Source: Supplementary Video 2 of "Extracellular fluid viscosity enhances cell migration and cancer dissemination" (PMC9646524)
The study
The authors culture human cells, mainly MDA-MB-231 breast cancer cells, in media of different viscosity, and test whether and how the viscosity of the surrounding fluid affects cell behaviour, including the actin cytoskeleton and movement. Viscosity is raised by adding methylcellulose, without appreciably changing osmolarity.

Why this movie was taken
It is part of the description of the cell edge on flat (2D) surfaces. MDA-MB-231 cells stably express Lifeact-GFP (green), which labels filamentous actin. Cells sit on collagen-I-coated glass and, according to the methods, were in the test medium for 2-6 h before filming. Top panel: a cell in 0.77 cP medium (baseline, close to water). Bottom panel: a cell in 8 cP medium. Confocal time-lapse, ×60 oil objective, 37 °C. The printed clock (min:s) runs from 00:00 to 02:30 over 26 frames, about 6 s apart (the methods state 5 s). Scale bar 10 µm.

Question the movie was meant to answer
How does the leading-edge lamella of a cell behave over a few minutes in each medium, and does it differ between the two viscosities?

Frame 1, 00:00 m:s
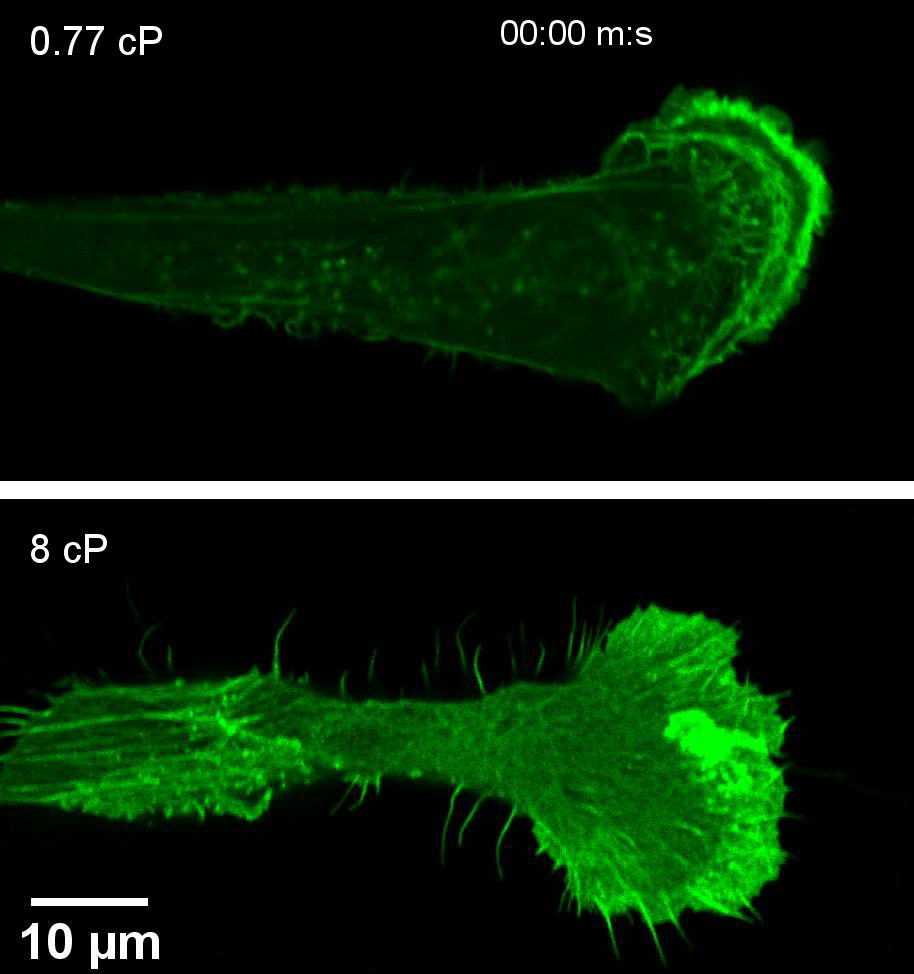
Each MDA-MB-231 cell crawls by assembling branched actin against the membrane at its front. Polymerisation pushes the edge outward, while membrane resistance and myosin pull drive the network back toward the cell body. Adhesions to the collagen can grip that network, turning assembly into advance; where the grip is weak, the edge tends to lift, fold and travel rearward as a ruffle. The experiment asks whether a roughly tenfold more viscous medium shifts this balance. Because the cells have had hours in their medium, we are seeing an adapted state rather than the first response.

Both cells are already polarised. At 0.77 cP, Lifeact concentrates F-actin in curved bands parallel to a narrow front, which are probably ruffles, transverse arcs, or both, with a finer meshwork behind. At 8 cP, the cell spreads a broad fan with F-actin throughout, short bundles running toward the edge, and small spikes along the margin. Long thin protrusions along its sides could be filopodia or retraction fibres. The intense patch behind the front may be a dorsal fold or a dense actin cluster; one optical plane cannot decide. Lifeact brightness between two cells also reflects expression, so organisation is the safer comparison, and motion must show which edge is stable.

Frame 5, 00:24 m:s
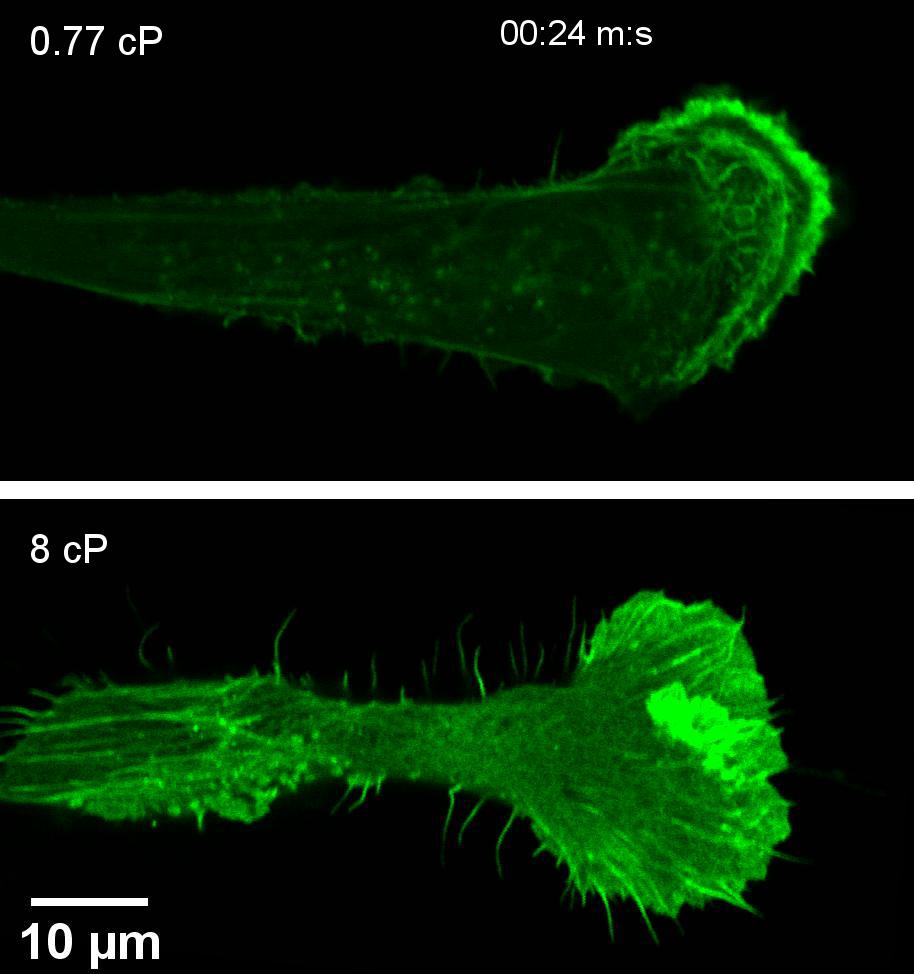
The cell at 8 cP is assembling actin fast, but along much of its edge it draws the new network back as quickly as it builds it. Fine F-actin features behind the lower front travel rearward at roughly 5-6 µm/min, while that edge holds or slips back by up to 1 µm and the lower flank draws in by about 1 µm. Assembly wins locally: the side lobe pushes outward by about 1 µm, the notch between this lobe and the central front fills by roughly 2 µm, and rearward flow in the lobe is slower. Radial bundles in the lobe sharpen as it spreads, which would fit adhesions gripping the network, though adhesions are not labelled. The dense actin patch grows and its rear border moves about 1.5 µm toward the cell body, so it probably rides this flow, as a dorsal fold or actin cluster would. The thin side protrusions barely move, which favours anchored retraction fibres over actively probing filopodia.

At 0.77 cP, the cell remodels its front without clear net gain. Faint flaps appear beyond the main actin band and disappear within seconds, and the meshwork behind rearranges into loops, yet the bands themselves move rearward by no more than about 0.5 µm/min. Assembly here is probably being spent on ruffling and turnover, but 24 s is too short to call the edge stalled.

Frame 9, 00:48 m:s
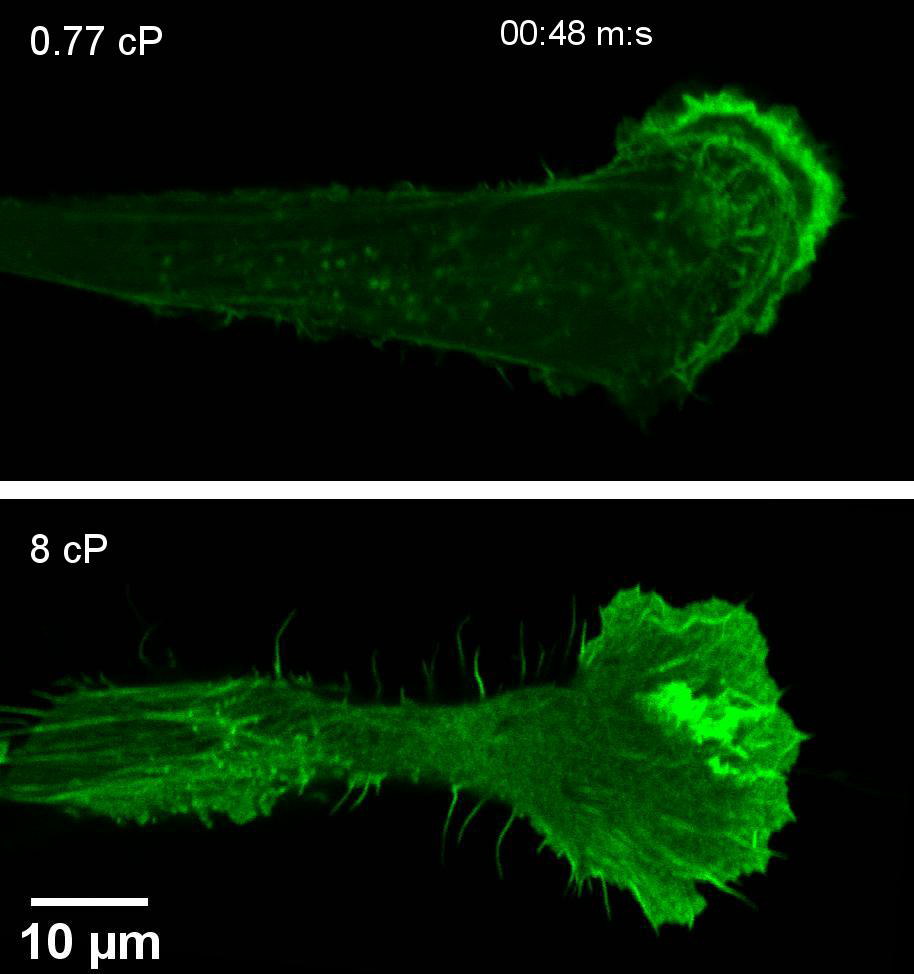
At 8 cP, the cell advances where assembly exceeds a flow that is still running rearward. The central front gains about 1 µm and the front-facing side of the upper lobe about 1.5 µm. At the lower flank a flat lobe spreads 1-2 µm between thin spikes, absorbing much of their length, while the margin just ahead of it draws in by 1-2 µm and leaves a bay. Such filling probably reflects branched actin growing between existing bundles. Along the rest of the lower front, network still moves back at about 6 µm/min under a nearly stationary edge, so assembly there only replaces what is withdrawn. In the upper lobe, new lamellipodium extends past the old margin while an F-actin line drifts inward roughly 1-2 µm behind it. This line could be an arc carried back as assembly continues ahead, or a low ruffle.

The dense patch thins and fragments while its rear border shifts by less than 1 µm. Disassembly, or a fold flattening out of the optical plane, now seems more important for the patch than transport.

At 0.77 cP, faint flaps keep forming outside the main actin band and the outer edge gains at most about 1 µm. The loops behind it dissolve into short streaks, showing rapid remodelling, but the nested bands persist. Assembly and turnover therefore still nearly balance there.

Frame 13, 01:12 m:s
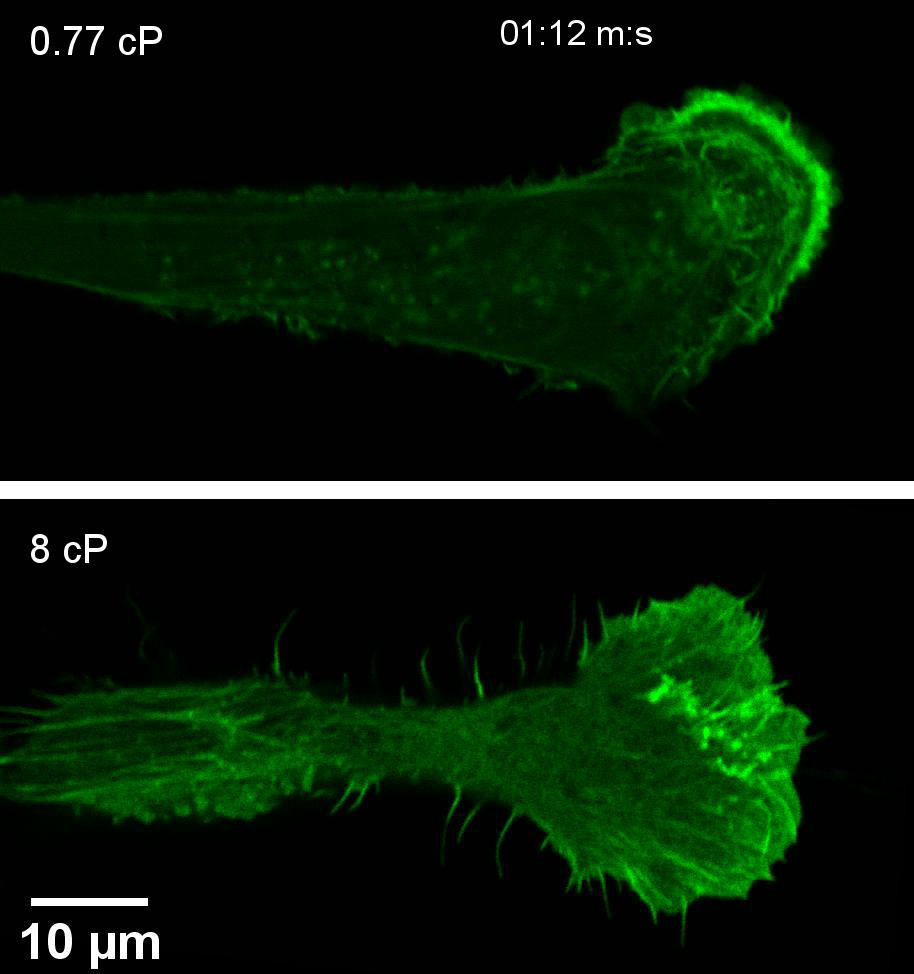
At 8 cP, the cell redirects its protrusion toward the front, where the edge now outruns the network flowing back beneath it. New lamellipodium fills the recess in the upper lobe and the bay beside the lower lobe by roughly 2-3 µm, while the lower lobe's tip and the rearward shoulder of the upper lobe withdraw 1-2 µm. Spikes remain where that shoulder withdrew, supporting a retraction-fibre origin for at least some of them. In the lower front, F-actin arcs form at the edge and travel rearward: a short older arc moves steadily inward at about 5 µm/min, a longer one leaves the margin around 01:00 and follows, and another is forming at the edge by 01:12. These arcs are probably denser strips of lamellipodial network carried back by flow. The edge gains about 1 µm against this flow, so assembly must be faster than before. The dense patch, by contrast, breaks into puncta and streaks with its rear end in place, favouring local disassembly or unfolding over transport.

At 0.77 cP, the outer actin band narrows, the lower arcs fray into short filaments, and rounded flaps appear briefly outside it, possibly ruffles or small blebs. The main front gains no ground, so turnover still offsets assembly.

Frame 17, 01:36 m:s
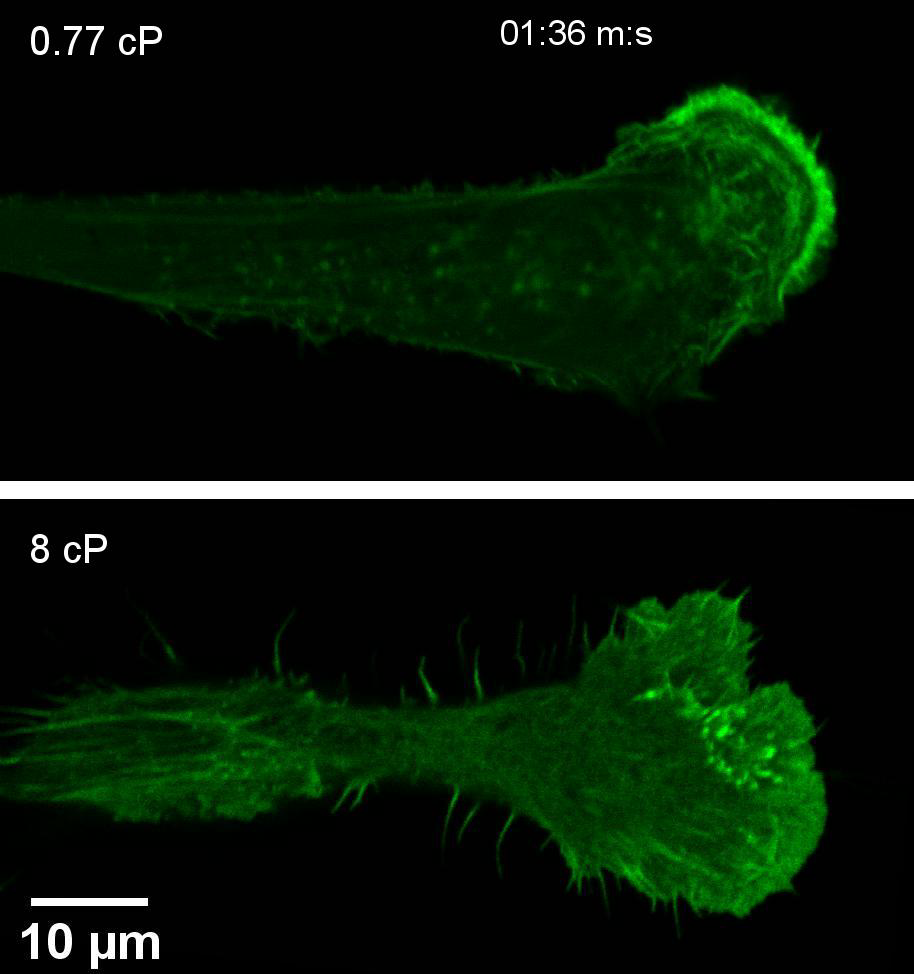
At 8 cP, the cell concentrates its advance in the lower and central front while giving up ground in the upper lobe. The lower front moves steadily outward by about 2 µm as a smooth sheet, a rate near 5 µm/min, while the network behind it still flows rearward at about 4 µm/min. Assembly at the edge therefore runs at roughly the sum, about 9 µm/min, and the advance reflects faster assembly more than an arrested flow. The F-actin arcs left by the edge are carried inward and break up, the older one first. Radial bundles dim along with the whole cell and keep their contrast against the surrounding network, so they are not selectively lost. The front-facing side of the upper lobe withdraws by up to 2-3 µm while the central lobe widens, opening a cleft between them. Local loss of grip or stronger contraction could explain this, and the lobes may compete for actin or membrane. The dense patch resolves into separate puncta that stay nearly in place amid the flow; these could be fold remnants or adhesion-linked actin foci.

At 0.77 cP, the cell keeps its actin bands and gains no ground at the main front. An upper flap disappears and the lower margin reshapes, consistent with continuing turnover.

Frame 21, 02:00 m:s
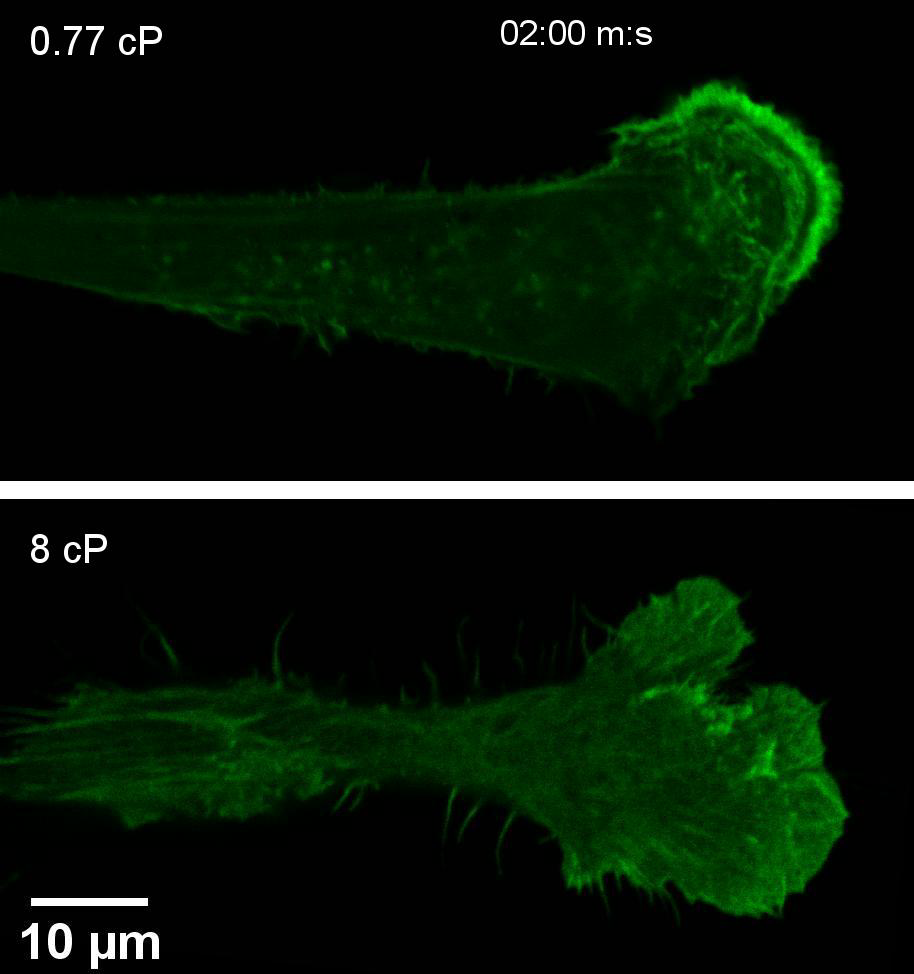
At 8 cP, the cell splits its broad front into more distinct lobes while still extending. The lower front advances steadily by almost 2 µm, and the upper lobe's tip gains about 1 µm even as its flanks draw in, deepening the cleft beside it by 2-3 µm. Assembly therefore continues at the lobe tips while the margin between them retracts; local contraction or weaker adhesion could cause this. The rear puncta fade, while those remaining merge into short streaks beside the cleft and within the central lobe. This selective loss favours local disassembly over bulk rearward transport, though motion out of the plane remains possible. A new F-actin arc appears late, about 3-4 µm behind the lower edge, suggesting that the advancing sheet keeps reorganising.

At 0.77 cP, rounded flaps appear outside the actin band and then largely fold in or vanish. The main front gains no more than about 0.5 µm, although a recess in the lower flank fills by 1-2 µm, so protrusion here is local and mostly transient.

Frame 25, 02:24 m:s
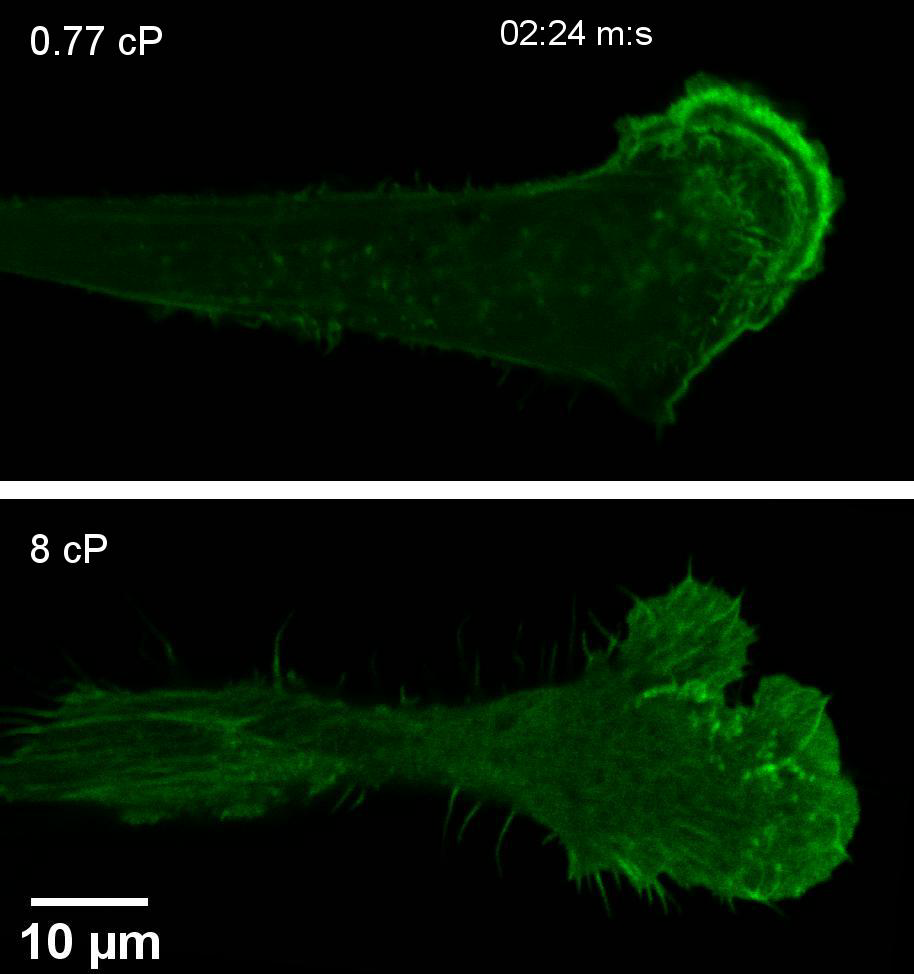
At 8 cP, the cell narrows its protrusion to the front and gives up ground at its flanks. New lamellipodium grows 1-2 µm past the central lobe's old margin, leaving an F-actin line there and filling the notch beside the lower front, which gains about 1 µm while its network still flows rearward at about 5-6 µm/min. Meanwhile the lower flank and the rear side of the upper lobe withdraw 1-2 µm, exposing more spikes. The spike at the upper lobe's tip is different: the sheet advances about 1 µm until 02:12 and then draws back by about 0.8 µm, while the spike's tip creeps on by about 0.7 µm. Exposure therefore accounts for roughly half its length and growth for the rest, so it is probably a filopodium, and retraction alone cannot explain every spike. The central streak and the lower arc break into puncta, as local network disassembly would predict.

At 0.77 cP, the cell gives back part of the lower-flank gain I noted. The folded margin pulls in by about 1-1.5 µm and straightens into one thin F-actin line, probably under contractile tension, while the corner at its rear end pushes out by about 1 µm and a rounded bulge persists toward the front. Flaps still form outside the banded front, which makes little net progress.

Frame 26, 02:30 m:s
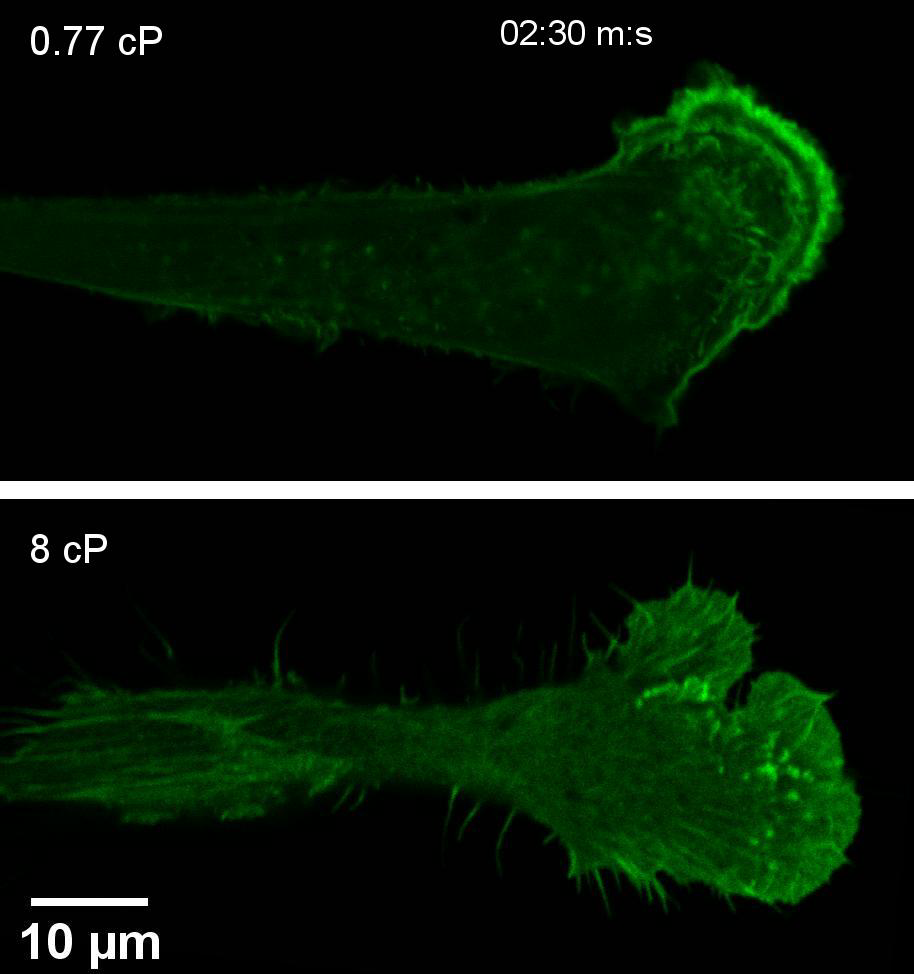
At 8 cP, the cell almost holds its central front while the upper lobe draws in. The new lamellipodium beyond the old F-actin line gains only about 0.2 µm in these 6 s, and the inner end of that line fades into puncta. Puncta now stand out where the lower arc lay, consistent with older network breaking down unevenly as assembly continues ahead. The sheet around the upper lobe's tip spike withdraws by about 0.5 µm while the spike's tip barely advances, so exposure accounts for this latest lengthening; growth may explain only the earlier part.

At 0.77 cP, the cell raises a faint rounded flap about 1 µm beyond its banded front, which otherwise holds position.

Over 2.5 min, the 8 cP cell advances its lower front by 5-6 µm as a sheet whose actin flows rearward at about 5 µm/min throughout, so fast assembly drives the gain; the 0.77 cP cell ruffles with little net gain and its persistent bands hardly flow. Higher viscosity may favour this steadier protrusion, but one cell per condition cannot establish that or reveal the mechanism.

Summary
A crawling cell assembles actin at its front; adhesion, contraction and membrane load help determine whether assembly becomes advance, rearward flow or ruffling. At 0.77 cP, the cell keeps nested F-actin bands parallel to its front throughout. The bands and the meshwork behind drift rearward by no more than about 0.5 µm/min, faint flaps form outside them and vanish within seconds, and the main edge ends only about 1 µm ahead. The lower flank gains ground by 02:00, then partly gives it back and straightens by 02:24.

At 8 cP, the cell spreads a broad fan whose outer network flows toward the cell body at about 4-6 µm/min, slowing to about 2.5 µm/min deeper in. The lower front is stationary or slips back until about 00:48, then advances as a smooth sheet, fastest (about 5 µm/min) around 01:12-01:36. F-actin arcs form at its edge and are carried rearward before they break up. The foremost edge gains about 6 µm in 2.5 min, while the lower flank withdraws and a cleft deepens beside the upper lobe until about 02:00. The narrow neck hardly changes, so the movie shows remodelling of the front rather than whole-cell translocation.

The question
The two lamellae behave differently. At 0.77 cP, the cell ruffles and remodels behind a nearly stationary edge (00:48, 01:36 and 02:30 show similar edge positions). At 8 cP, the cell extends a broader, flatter-looking sheet whose foremost edge moves forward in successive frames (00:48, 01:36, 02:00, 02:30), with local retraction at its sides. Flow slows only modestly while the edge advances, so the gain comes mainly from faster assembly and not from halting the flow. The movie therefore answers clearly for these two cells, but only partly for viscosity: with one cell per medium, shape, crawling phase or Lifeact level could contribute. It does not reveal the mechanism, because membrane tension, adhesions and myosin are unlabelled, and a single optical plane cannot measure ruffle height.

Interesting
First, the 8 cP lamella combines fast rearward flow with advance: flow plus edge speed implies assembly near 5 µm/min early and about 9 µm/min at 01:12-01:36. These rates fit a fast lamellipodial zone ahead of a slower lamellum, as in other cells (PMC2535565). In the study's photoactivated-actin movie, another 8 cP cell incorporates actin at its rim and moves that band inward, which supports the flow; the 0.77 cP cell there shows no comparable band. I have high confidence in the flow, low in viscosity as its cause. Speckle imaging with paxillin in many cells would test whether adhesions set the slow zone.

Second, at 8 cP the dense actin patch fragments into puncta by 01:36, its rear border moving less than 1 µm after 00:24 while network nearby keeps flowing. It could be a collapsing dorsal fold or a disassembling actin store; I favour local disassembly, with moderate confidence. The whole panel dims by more than half until 02:12 and then partly recovers, so absolute brightness is unreliable, but dimming does not explain the fragmentation. Fast z-stacks with a membrane marker, cortactin and paxillin would separate fold, branched actin and adhesion foci.

Third, a cleft splits the 8 cP front while the neighbouring lobe tips extend (01:36-02:00). Lobes may compete for actin or membrane, or myosin may pull locally; confidence is low. Imaging myosin and paxillin together, then locally photoactivating Rac in one lobe, would test this. The thin side fibres beside the neck stay put and are probably anchored retraction fibres; interference reflection would test their attachment.

